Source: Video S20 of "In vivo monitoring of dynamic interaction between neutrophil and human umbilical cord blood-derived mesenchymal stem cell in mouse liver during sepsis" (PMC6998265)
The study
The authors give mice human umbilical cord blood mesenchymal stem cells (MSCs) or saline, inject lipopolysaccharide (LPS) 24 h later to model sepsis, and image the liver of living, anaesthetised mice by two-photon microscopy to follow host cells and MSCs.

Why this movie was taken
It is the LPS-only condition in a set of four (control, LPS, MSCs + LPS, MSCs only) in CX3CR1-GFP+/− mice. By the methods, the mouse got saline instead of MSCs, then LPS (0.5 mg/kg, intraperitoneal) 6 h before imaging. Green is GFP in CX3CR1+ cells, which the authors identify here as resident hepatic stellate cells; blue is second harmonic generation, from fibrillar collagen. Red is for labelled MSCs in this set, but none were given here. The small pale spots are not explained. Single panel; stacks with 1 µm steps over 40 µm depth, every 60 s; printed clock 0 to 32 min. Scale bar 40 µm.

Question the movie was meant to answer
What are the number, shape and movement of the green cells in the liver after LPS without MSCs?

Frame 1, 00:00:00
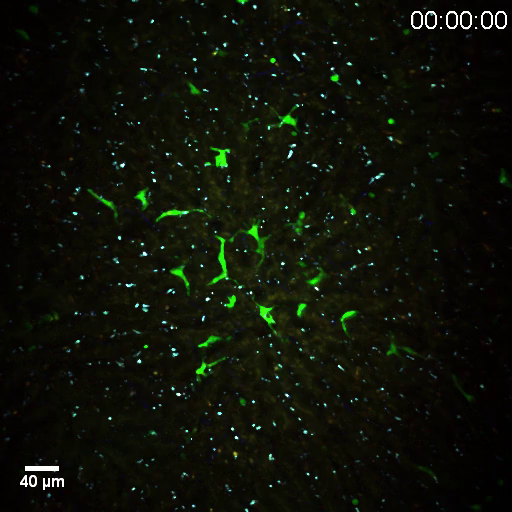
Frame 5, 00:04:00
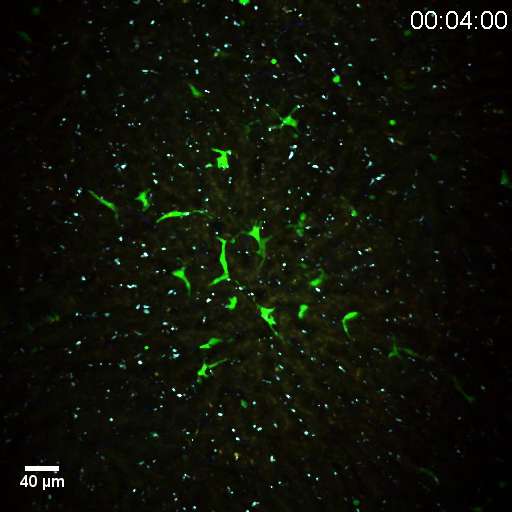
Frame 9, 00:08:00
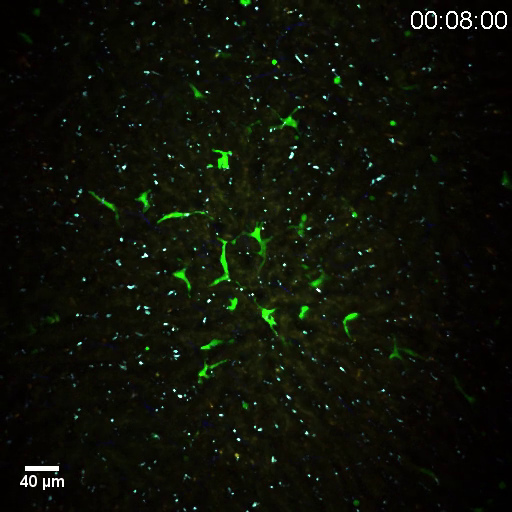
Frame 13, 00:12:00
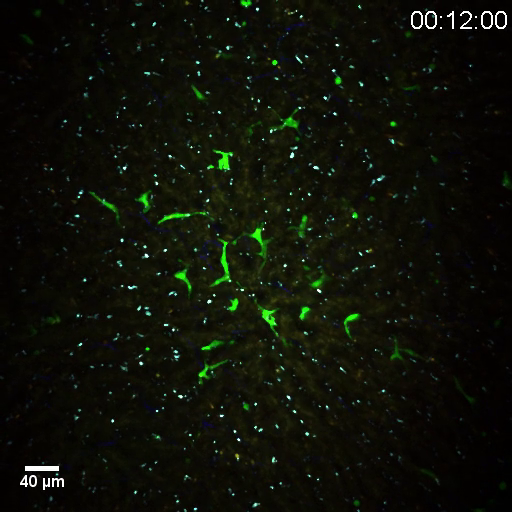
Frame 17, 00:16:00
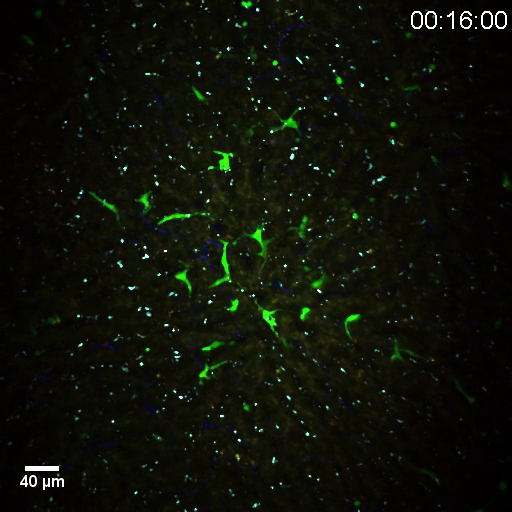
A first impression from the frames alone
The unexplained specks could be vitamin A droplets marking a second, GFP-negative stellate cell population. Seen: hundreds of small, bright, broad-spectrum specks keep their places for 32 min. Many are elongated or in close pairs and lie in rows fanning out from the oval. Most lie away from GFP+ bodies, though a few overlap them, for example in the middle of the long cell left of the oval. Known: quiescent stellate cells store autofluorescent retinoid droplets and are spread regularly through the lobule. Lipofuscin is also broadly autofluorescent and gathers near bile canaliculi. Inference: if the specks are retinoid, the movie holds its own stellate-cell marker, and it mostly fails to match CX3CR1-GFP. Many GFP+ cells would then more likely be macrophages or dendritic cells. If the specks are lipofuscin, the rows trace hepatocyte plates instead. The excitation wavelength is not given here, so I cannot choose.

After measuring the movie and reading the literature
Unlabelled liver specks, possibly vitamin A, mostly outside GFP cells
Hundreds of small unlabelled specks stay fixed in all five mouse liver films of this type that were measured, and in this film 284 of 293 lie outside the green cells the authors call stellate cells; they may be ordinary vitamin A droplets, but no test that would show this could be run.

The tests that would identify the specks (spectrum, excitation series, desmin, F4/80 or canalicular stains, 3D distances) cannot be run on these files. The one indirect test possible, rapid fading, came out against vitamin A.

What is seen: in this movie 584 specks, 92.5% still in place at 32 min against 17.6% by chance, drifting only with the tissue. They emit in blue, green and red. All 5 CX3CR1-GFP movies measured have them (402 to 783 per field), including saline control, and so do all six panels of Fig. S3. They are not a product of LPS or injected cells. Numbers differ between fields, one field per condition, so no treatment effect is claimed.

In this movie 284 of 293 blue-bright specks are off GFP cells. GFP cells cover little of the field, so this alone means only that specks are not concentrated there. Overlap was no more than chance or borderline here (p=0.04 in a check, p=0.11 and 0.51), and at chance in S18 and S19. It was above chance in S21 (20 of 751, p=0.014) and S17 (53 of 778, 30 of 45 cells; collagen confounds), and mostly weakened at a higher threshold. Some GFP+ cells may thus carry or touch specks.

Rows fanning from the oval are not supported. Elongated specks follow local striping here (n=156, p=0.001) and in S18 (p=0.012), not significantly in S19 (p=0.10). The texture profile suggests a sinusoidal side in this movie, but the contrast is a few percent and S18 does not separate the directions.

Cause is untested. Stellate-cell vitamin A is a known spot-like liver signal. Against it are 880-900 nm excitation, red emission, and blue loss of only 10-24% per movie where isolated stellate cells fade in seconds. Lysosomal or lipofuscin granules fit the stability; the strong blue, and a separate orange class, fit them less well. I put each at about 0.45.

That the GFP+ cells are not stellate cells does not follow from the specks: retinoid-poor stellate cells exist. The better reason for doubt is published: hepatic CX3CR1-GFP cells are treated as monocytes and macrophages, and the source gives no marker test in the passages read.

Nearest known is PMC3932198, spots read as stellate vitamin A. New here is only a count of off-GFP specks of unknown identity. Low interest: a caution about the cell label.

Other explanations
1. Lysosomal or lipofuscin granules in hepatocytes, Kupffer cells or other cells (about 0.45). For: emission in all three channels, little bleaching, same under all conditions; S17 and S21 overlap with GFP+ cells would fit granules in macrophages. Against: strong blue; a rarer orange, blue-poor class exists (11 objects here; 50 in S18, RGB 49/60/15) that fits lipofuscin better; weak sinusoidal position argues against canalicular lipofuscin but not against Kupffer lysosomes. No canalicular or Kupffer marker: untested.
2. Specks belong to the GFP+ cells. Against: 284 of 293 off GFP bodies here. For: S21 and S17 overlaps; dim processes may be missed in projection. A minority may be so.
3. Collagen SHG or scatter (<0.05). Against: SHG is blue only, specks are also green and red.
4. Noise or compression artefact (<0.02). Against: 92.5% persistence against 17.6%, moving with tissue.
5. MSC debris (<0.02). Against: present in saline control S19.

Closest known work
Nearest: PMC3932198 (opened), intravital mouse liver, fluorescent spots at 366/450 nm used as an indirect measure of vitamin A-storing HSCs. Same: scattered fluorescent spots in living liver read as HSC vitamin A. Differs: one-photon UV with a vitamin A filter, no CX3CR1-GFP. Left as new: only the count that most such specks are off CX3CR1-GFP cells, in material where the specks are unidentified.
PMC6960139 (opened): lists HSC vitamin A as liver autofluorescence; no CX3CR1.
PMC9102395 (opened): vitamin A of isolated mouse HSCs fades in seconds; macrophages and DCs contaminate HSC preparations.
PMC3174979 (opened): HSC subsets differ in retinoid content.
PMC10945343 (opened): intravital CX3CR1-GFP liver; says most monocytes and macrophages are GFP+, treated apart from HSCs.
PMC12913479 (opened): review, HSCs as CX3CL1 source, immune cells as CX3CR1+ effectors.
PMC9330531 (opened): CX3CR1+ DCs/macrophages in liver.
PMC10837128 (opened): desmin HSCs and F4/80 cells in 3D.
PMC7527534 and PMC3743839 (opened): liver imaging, hepatocyte autofluorescence; no speck comparison seen.

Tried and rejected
Radial rows: first run used a wrong centre (row 212; 12 elongated specks within 80 px looked radial, 24 degrees), lost when redone at 252,245. Enrichment on GFP cells: z about 6 loose, threshold- and mask-dependent when strict. Ring darkness (0.95-0.98 in three movies) may be compression ringing; replaced by directional profiles. Loss to 0.64 in a check is biased by choosing frame 1 peaks. A halving of speck signal in S21 and S17 in a check was drift off a fixed mask: after registration only 10-11% in blue is lost. Orange granules inside GFP cells in S18 (9 of 50 against 1.3% expected) not relied on: saturated GFP may spill into red. Cell-number argument (HSCs 5-8% of cells against about 19 GFP cells) not used: volume in view unknown.

